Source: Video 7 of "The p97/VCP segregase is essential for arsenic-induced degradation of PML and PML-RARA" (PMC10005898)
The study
The authors use human U2OS cells in which the PML gene was knocked out and replaced with YFP-tagged PML (isoform V). They treat the cells with arsenic, and use an inhibitor or siRNA against p97 or its cofactors, to test whether these proteins play a part in how PML responds to arsenic.

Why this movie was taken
It is one of a set comparing siRNAs (non-targeting, p97, UFD1, NPLOC4, UBXN6). Here the cells received siRNA against p97 about 2 days before 1 µM arsenic was added. Green is YFP-PML, which marks PML nuclear bodies; there is no DNA or cell-outline marker. Single panel with several cells, widefield fluorescence at 37°C, deconvolved, shown as a maximum projection of 5 z-planes 2 µm apart. One frame every 15 min for 9.75 h after arsenic addition; no clock is printed. Scale bar 5 µm.

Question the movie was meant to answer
In cells depleted of p97, what happens to the number, size and brightness of PML bodies over time in arsenic?

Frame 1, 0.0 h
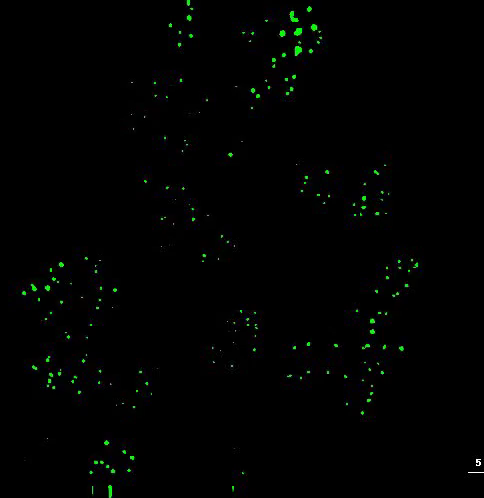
These U2OS cells carry YFP-PML V as their only PML, and it assembles into PML nuclear bodies: SUMO-rich condensates with a PML shell that recruit many partner proteins. From other work, arsenic binds cysteines in PML, promotes its multimerisation and drives heavy SUMO modification. The ubiquitin ligase RNF4 reads the SUMO chains and ubiquitinates PML, which goes to the proteasome. The p97 ATPase uses ATP hydrolysis to unfold and extract ubiquitinated proteins, often with UFD1-NPLOC4, so it could plausibly pull modified PML out of the bodies. Knocking p97 down tests that step: if extraction is needed, bodies should persist or enlarge in arsenic rather than fade.

At the start of arsenic exposure, the cells already hold well-formed bodies. The YFP-PML foci fall into clusters, each probably one nucleus, and many contain roughly five to twenty compact bodies. Cells differ widely: one near the top has several large, irregular bodies, while others have only small, faint ones, probably reflecting different PML levels. Almost no diffuse nucleoplasmic PML shows, although a dim pool could fall below the display threshold. p97 siRNA therefore has not prevented body assembly, but without the non-targeting control, I cannot say whether depletion has already changed their size or number.

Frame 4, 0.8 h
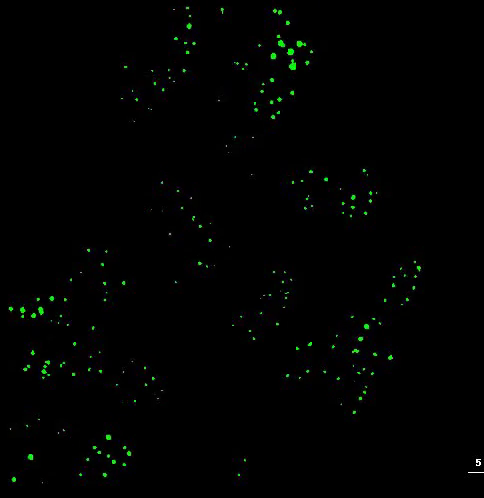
The cells keep their PML bodies through the first 45 min of arsenic, with no clear loss or general growth. Within most nuclei the bodies largely hold their relative arrangement while the whole cluster shifts or turns, as in the cells on the left. This suggests that nuclei are moving and carrying their bodies along, and the large bodies appearing at the lower-left edge belong to a cell coming into view.

The clearest change is in the PML-rich cell near the top, where several irregular bodies now look rounder and more compact. In other cells, arsenic promotes PML multimerisation and SUMO modification within about an hour, so this may be early remodelling of the shell, although nuclear rotation could also change their outlines. The faintest foci come and go near the display threshold, so I would not call that clearance.

Because arsenic-driven PML degradation normally takes hours, this persistence does not yet show that p97 is needed. The brightest bodies also look saturated, which could hide modest gains or losses of YFP-PML.

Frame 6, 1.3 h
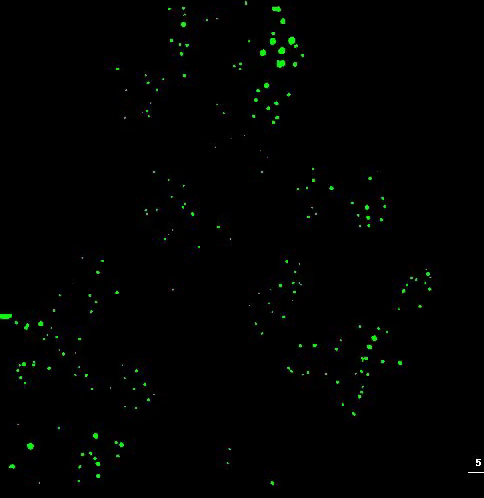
The cells still hold their PML in bodies at 1.3 h, and the bodies show no clear net growth, so neither removal nor recruitment of PML dominates yet. In the bright cell near the top, the same five large bodies keep their arrangement as the nucleus drifts. Some have smoother outlines, but their summed area stays within about a tenth of its 0.8 h value, and field-wide body size is unchanged. The smoother outlines still allow early shell remodelling, since arsenic promotes PML multimerisation and SUMO modification in other work. The isolated large body at the lower left looks slightly bigger than at 0.8 h and then stops changing, which a small focus shift could explain. Two bodies at the upper end of the bright cluster now appear as one, through either fusion or overlap in projection.

The PML-rich cell at the left edge loses bodies from view because it is leaving the field, not because it is clearing PML; the elongated edge signal is an imaging effect. Most other nuclei keep similar small bodies while moving or turning. It is still too early to attribute this persistence to p97 loss.

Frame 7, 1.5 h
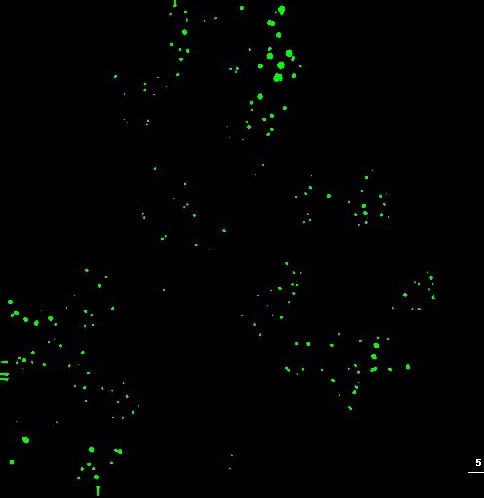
The PML bodies still persist at about 90 min, with no sustained growth or clearance over this interval. The PML-rich cell at the left edge has moved back into view with a row of bright, compact bodies, which confirms that its earlier loss was drift out of the field rather than degradation. In the bright cell near the top, the large bodies travel together in the same arrangement, so the nucleus is again carrying them along. Most stay large and round, although one now looks smaller, perhaps through a focus change.

The isolated large body at the lower left keeps the size it had at 1.3 h, so arsenic is not visibly driving more PML into it. The apparent merger in the bright cell still looks two-lobed, favouring contact or overlap over completed fusion.

Arsenic-modified PML probably remains inside these bodies, but YFP alone shows neither SUMO nor ubiquitin. It remains too early to credit p97 loss.

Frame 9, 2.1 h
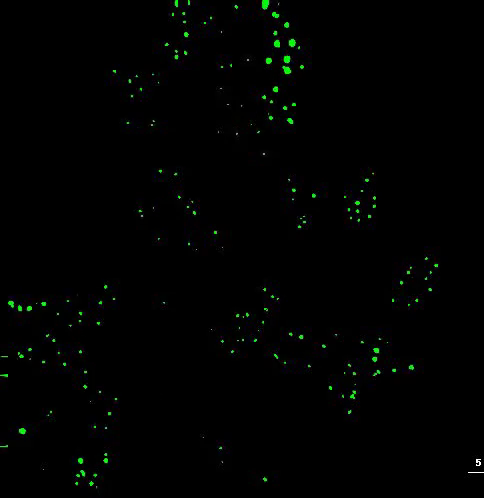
The cells still retain their PML bodies just over 2 h into arsenic, with neither general clearance nor general enlargement, so any PML removal is too slow to show at the level of whole bodies. The five large bodies in the PML-rich cell near the top stay recognisable as the nucleus moves. The lowest of them looks more compact, with a small lobe still beside it, which could be shell remodelling, rotation or separation of overlapping bodies.

In the group just below, two neighbouring bodies draw together and now appear as one elongated focus. This may be the start of coalescence, but contact in projection would look the same. A nearby PML-poor cell shows more faint foci, though these remain close to the display threshold and do not establish new assembly.

The central nucleus migrates and reshapes its array of small bodies without obvious loss, and the new body at the bottom edge has drifted in. Persistence fits impaired extraction of modified PML, but does not yet separate it from normal slow turnover.

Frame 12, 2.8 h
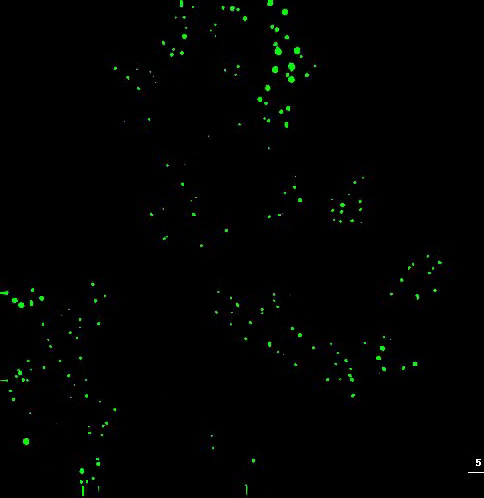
The PML bodies in PML-rich nuclei are still being maintained nearly 3 h into arsenic, so any removal has not outpaced the PML held in them. The five large bodies near the top keep their size and layout as their nucleus drifts. The small lobe beside the lowest one is now a distinct body next to it, so overlap of two bodies explains it better than shell remodelling. In the group just below, the pair that drew together has stayed a single focus for 45 min, which favours coalescence, although overlap remains possible.

The PML-poor cell beside them behaves differently, with its faint foci dwindling from about eight to two or three. This could be an early loss of PML from small bodies, perhaps where p97 knockdown is incomplete, but a slight focus shift could push such dim foci below the display threshold. Bodies newly visible at the top edge have probably drifted in rather than formed there.

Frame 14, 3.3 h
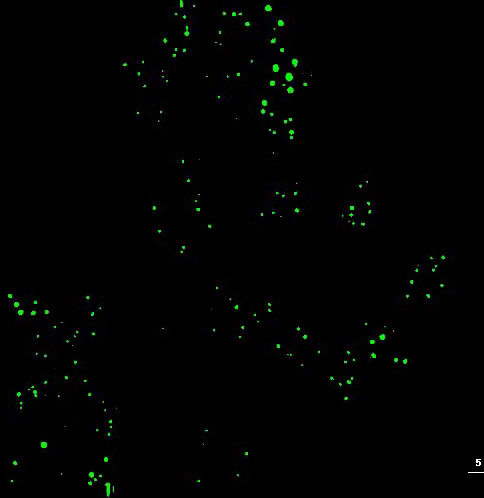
The cells are still keeping most of their PML in bodies at 3.3 h, and this interval weakens two earlier hints of change. In the group below the PML-rich cell, the apparently coalesced focus has resolved into two adjacent bodies, so overlap or contact now explains it better than fusion. The PML-poor cell beside it shows about five or six faint foci again, which argues against the early PML loss I suggested and for a focus or threshold effect.

In the PML-rich cell, one of the five large bodies shrinks within the last 15 min while the other four stay large. Just below, another body shrinks and then regains size, so axial movement is likelier than selective degradation. A few PML-poor nuclei also show fewer tiny foci, but their brighter bodies persist. PML turnover remains slow at the whole-body level, compatible with impaired p97 extraction but not proof of it.

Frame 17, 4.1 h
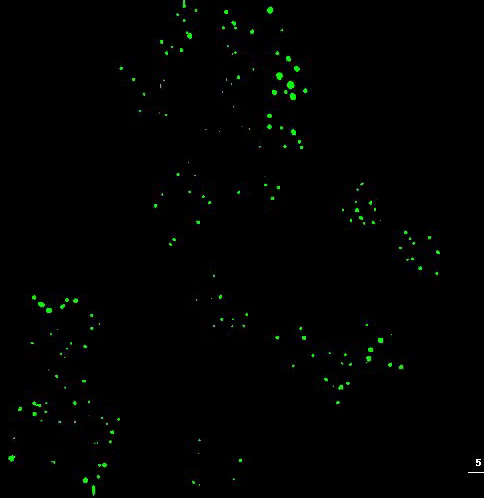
PML still stays in its bodies at just over 4 h, and several more apparent losses turn out to be reversible or unconfirmed, so the cells show no general clearance. In the PML-rich cell near the top, the large bodies keep their size and layout as the nucleus drifts. A medium body above them shrinks to a speck within the last 15 min, which probably reflects axial movement. The PML-rich nucleus at the left edge has moved fully into view with six bodies. One of its smaller bodies vanished and returned along the way, as expected if bodies drift in and out of focus rather than being degraded.

One PML-poor nucleus near the centre falls from about eight small foci to four, stepwise rather than flickering. It could be losing PML slowly, or small bodies could have merged or sunk below threshold.

The persistence is unlikely to be just normal slow turnover. In the matched movie with non-targeting siRNA and arsenic, about half the bodies and half their summed area are gone by this time. Here the summed area is unchanged, as impaired p97 extraction would predict.

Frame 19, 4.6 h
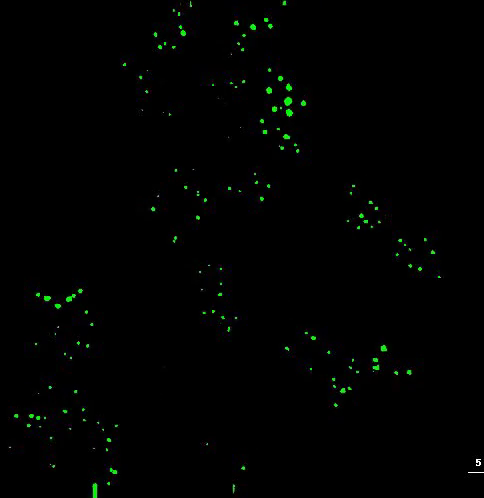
The cells keep their PML in bodies at 4.6 h, but in slightly fewer of them. Across the field the count falls by about a tenth over this half hour while the summed body area stays the same, so PML is not obviously being cleared. Small foci could be merging, passing PML to larger bodies or slipping below threshold. Two PML-poor nuclei near the centre show how easily small foci come and go: each showed about four at 4.1 h, then about seven at 4.4 h, and still has around six. This corrects my suggestion of slow, stepwise PML loss there: the bodies probably left the sampled depth or fell below threshold, although some reassembly of small foci cannot be excluded.

The PML-rich nucleus near the top keeps nine recognisable bodies as it drifts. One of its large bodies looks smaller while the others hold their size, so this is not a nucleus-wide decline. The PML-rich nucleus on the left also keeps its six bodies, with two now touching or overlapping. The isolated large body at the lower left moves out across the edge, so its absence is not degradation.

The non-targeting siRNA cells have lost about half their body area by this stage of arsenic, so the retention here fits impaired p97 extraction better than slow turnover.

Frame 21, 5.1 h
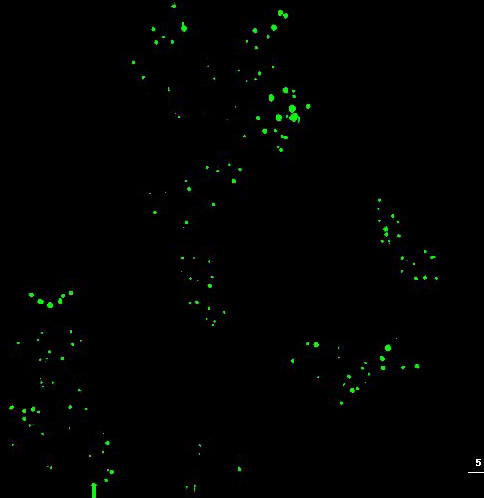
The p97-depleted cells still hold PML in bodies at 5.1 h, while the PML-rich nucleus near the top shows changes in individual bodies. One sizeable upper body becomes a smaller body with a speck above it, then two small foci. This may be partial disassembly or fission, but rotation separating overlapping bodies, or axial movement, remains possible. The largest body looks smaller as its lower neighbour broadens and gains a curved side lobe. The opposite directions argue against nucleus-wide loss, and contact or overlap could explain the lobe.

The left PML-rich nucleus retains its six bodies, and the upper of the two right-hand nuclei keeps about ten while its array narrows, suggesting rotation or reshaping. Of the two central PML-poor nuclei, one retains about five foci while the other falls from six or seven to three or four. Given the earlier rebound, this is not yet clearance. Persistence remains compatible with impaired extraction, but YFP cannot show whether modified PML is accumulating.

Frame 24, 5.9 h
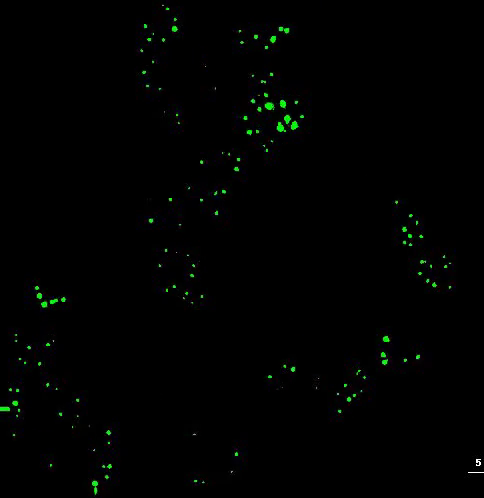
The PML-rich nucleus near the top keeps its large bodies at nearly 6 h and may be pooling PML into fewer of them. Two medium upper bodies stood apart at 5.4 h, touched at 5.6 h and now appear as one larger oval. In arsenic, multimerised, SUMO-linked shells could favour such coalescence, but earlier apparent fusions came apart, so this one needs to persist. The body I suspected of disassembling at 5.1 h regained size by 5.4 h, so axial movement or rotation explains it better. Its neighbour's curved lobe also vanished, while a different large body now has one, which suggests small bodies passing alongside.

The left nucleus still holds six bodies as their array bends, probably through nuclear rotation or reshaping. The two central PML-poor nuclei each show about five foci, so the second has recovered and clearance is again not supported. PML therefore remains in bodies without nucleus-wide loss, compatible with impaired p97 extraction, but the non-targeting control is still needed.

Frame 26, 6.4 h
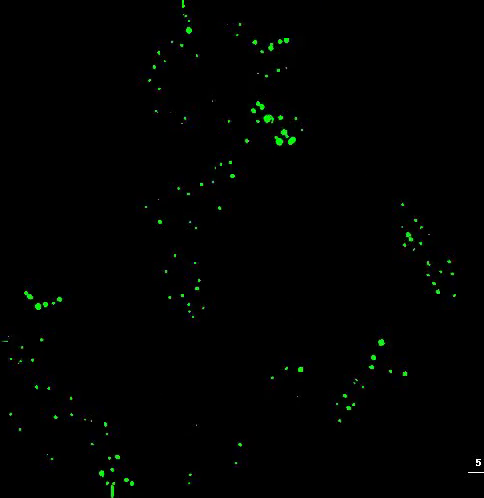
The PML-rich nucleus near the top still concentrates YFP-PML in a few large bodies at 6.4 h, but the possible coalescence at 5.9 h has not held up. The oval that appeared when two medium bodies met shrank to less than half its area by 6.2 h and is still small. A true fusion product should have kept the PML of both parents. Overlap in projection followed by one body moving out of the sampled depth is therefore likelier, although rapid PML loss cannot be excluded. The largest upper body beside it was already large and single before the pair met; it stays round and has gained only a small side lobe.

Several small bodies on the lower-left side of this nucleus also disappear in the last 15 min. This could be PML loss or exchange into larger bodies, but nuclear tilt could carry them out of focus, as earlier rebounds suggested.

The left nucleus keeps its six bodies, the lower-right PML-rich nucleus keeps five, and the two right-hand nuclei largely hold theirs. Non-targeting siRNA cells retain only about a third of their body area by this stage of arsenic, so the retention here is not simply slow turnover and fits impaired p97 extraction.

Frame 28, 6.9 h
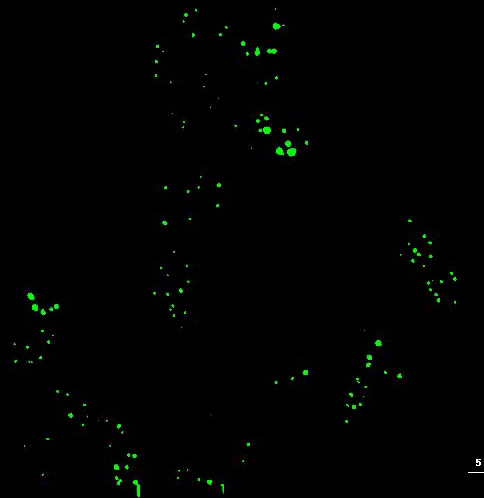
The cells still hold PML in bodies at 6.9 h, and the left PML-rich nucleus may be gathering it into fewer, larger ones. There, two touching bodies gave way to one larger focus by 6.7 h, which persists, leaving five bodies. In the nucleus near the top, the body suspected of being a fusion product stays small, so it gives no support for coalescence. Its large round neighbour simply keeps its size and loses its side lobe. Lower in that nucleus, a small body disappears as a large neighbour widens and rounds, as if absorbed, though this rests on the last 15 min alone.

Overlap is still a real alternative: in the upper right-hand nucleus, two bodies looked merged at 6.7 h and are separate again. The lower-right PML-rich nucleus keeps its five bodies, so coalescence is not uniform. The upper central PML-poor nucleus shows fewer foci while moving, too ambiguous to call clearance. Coalescing, persistent PML fits stalled p97 extraction, but arsenic-driven multimerisation alone could also favour it.

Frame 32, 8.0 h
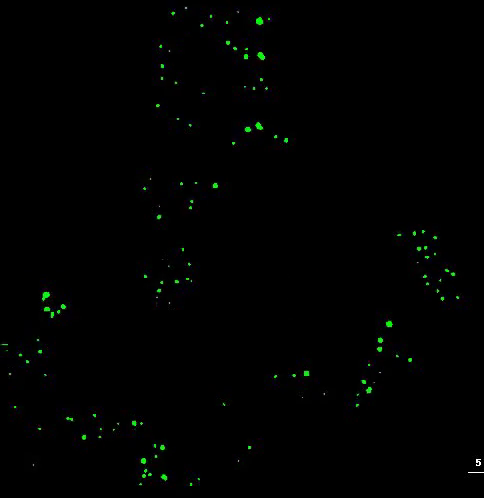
The PML-rich nucleus near the top abruptly loses most of its visible bodies. It still holds about a dozen, several of them large, at 7.7 h, but by 8.0 h only two larger foci and a few small ones remain. Other nuclei do not drop with it, so this is specific to one cell. Proteasomal clearance within 15 min after hours of stability seems unlikely. The cell has more probably tilted, rounded up (perhaps entering mitosis or dying) or lifted its nucleus out of the sampled depth.

Coalescence gains support in the group just above: two touching bodies become one by 7.2 h and remain one larger, now oval, focus. The lower-right nucleus carries its five bodies in the same arrangement, and the left nucleus keeps about five as they rearrange. PML therefore persists in most cells, compatible with impaired p97 extraction, while the outlier needs later frames to resolve.

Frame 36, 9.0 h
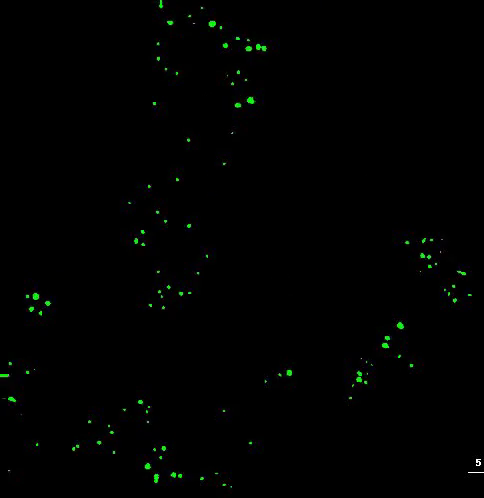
The p97-depleted cells still hold PML in bodies at 9 h, and the left PML-rich nucleus shows how misleading a sudden loss can be. All its bodies disappear at 8.2 and 8.5 h, then four return by 8.7 h and five are visible at 9.0 h. Degradation and rebuilding in that time is implausible, so the nucleus probably left the sampled depth.

The nucleus near the top does not recover its dozen or so bodies. Its two main foci look much larger and clumped at 8.5 h, then smaller again, with only small foci nearby. This is consistent with axial movement or cell rounding; PML also forms large aggregates in mitosis [PMC7045071], but without a DNA marker I cannot tell.

In the group above, the oval focus now appears as two touching bodies, so the coalescence I favoured at 8.0 h was probably contact or overlap. The lower-right nucleus keeps its five bodies, and the central PML-poor nuclei retain about nine or ten small foci each. Non-targeting siRNA cells keep only about a quarter of their body area at this stage of arsenic, so the persistence here fits impaired extraction.

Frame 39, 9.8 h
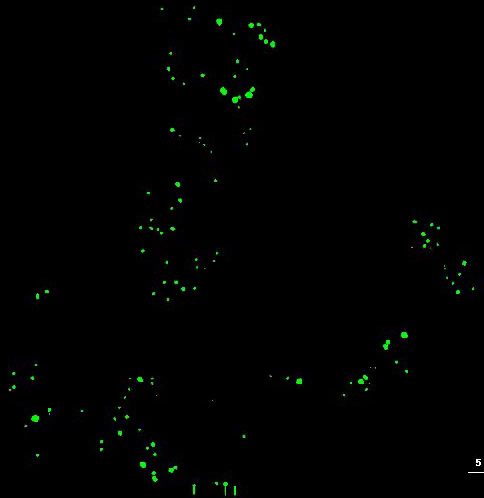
The p97-depleted cells end the movie with most of their PML still in bodies, but in fewer and larger ones than they started with. Counted bodies are down by nearly 40% since arsenic was added, mainly among the small and medium ones, whereas summed body area is down only about 15% and average body area is up by about 40%. Some of this comes from cells moving through the field, but the lower-right nuclei, which stay in view, show the same pattern. Small bodies may be merging with or passing PML to larger ones, or being cleared selectively by residual p97.

The PML-rich nucleus near the top corrects my 9.0 h reading that it had not recovered: it regains three to four large bodies by 9.2 h and keeps them, though fewer small foci surround them than before 8.0 h. Its earlier drop was therefore at least partly loss from view. The left nucleus again loses all five bodies by 9.2 h and shows only two at 9.8 h, which fits renewed axial movement better than degradation.

Near the lower-left edge, one body becomes larger and rounder from 9.2 to 9.8 h, perhaps by taking up PML or small neighbours, or by coming into focus. The lower-right nucleus keeps its five bodies, the uppermost about half again as large as at the start.

In the matched non-targeting siRNA movie, bodies and summed area fall to about a fifth to a quarter without enlargement. Retention here therefore fits stalled p97 extraction, probably with modified PML trapped in bodies, although YFP cannot show that modification.

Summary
PML builds SUMO-rich nuclear bodies. From other work, arsenic multimerises and SUMO-modifies PML, ubiquitin ligases including RNF4 mark it, and p97 extracts it for the proteasome [PMC12002637]. In these p97-siRNA cells, bodies were present at arsenic addition and most of their PML stayed in bodies to the end.

Irregular bodies in the PML-rich nucleus near the top looked rounder by 0.8 h without growing overall, possibly through shell remodelling. Most nuclei carried their bodies along as they moved, and many apparent losses or fusions reversed. Meanwhile small bodies gradually became fewer while average body size rose. A nucleus in the lower middle fell from about seven foci at 2.1 h to five at 4.6 h and three at 9.8 h, one of them enlarged. The lower-right PML-rich nucleus kept five main bodies, lost about three small foci nearby, and its uppermost body grew by about half. The top nucleus suddenly lost most visible bodies at 8.0 h and partly recovered, and the left nucleus repeatedly lost and regained its bodies, probably through axial movement.

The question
In p97-depleted cells, PML bodies become fewer and larger in arsenic, with little loss of PML area. Between 0 h and the last frame the count falls by nearly half, summed body area by only about 15%, and average body area rises by about half. Some of the count change reflects cells leaving or entering. Brightness cannot be judged, because large bodies are saturated and dim ones cross the display threshold.

The companion movies supply the control. With non-targeting siRNA and arsenic, count and summed area both fall to about a fifth and average size does not rise; without arsenic, both are maintained or increase. UFD1 siRNA resembles p97 siRNA but retains less (about half the count, two-thirds of the area), NPLOC4 siRNA retains about half of both, and UBXN6 siRNA loses nearly all. Retention therefore fits a block in p97-dependent extraction. Each is one field, knockdown is not shown, and YFP does not report SUMO, ubiquitin or total PML.

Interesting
1. PML seems to consolidate into fewer, larger bodies when extraction is impaired. Bodies might fuse or exchange PML, or residual p97 might clear small bodies first while large ones keep growing. I am fairly sure of the pattern, unsure of the mechanism: individual fusions were rarely convincing, and the suspected product in the top nucleus at 5.9 h shrank to under half its area. Test with finer z-stacks, unsaturated total intensity per nucleus, and photoconvertible PML.

2. Bodies often keep their relative arrangement while nuclei drift, as in the lower-right nucleus through much of the movie. Chromatin may restrain them even in arsenic. I am fairly sure of the pattern, unsure of the cause. Test by tracking bodies against labelled chromatin loci, with and without arsenic.

3. The top nucleus abruptly lost most visible bodies at 8.0 h, showed clumped foci at 8.5 h, then regained large bodies by 9.2 h with fewer small ones. Rounding, stress or mitosis could reorganise PML, but axial movement is at least as likely. Confidence is low; test with a histone marker and deeper z-stacks.

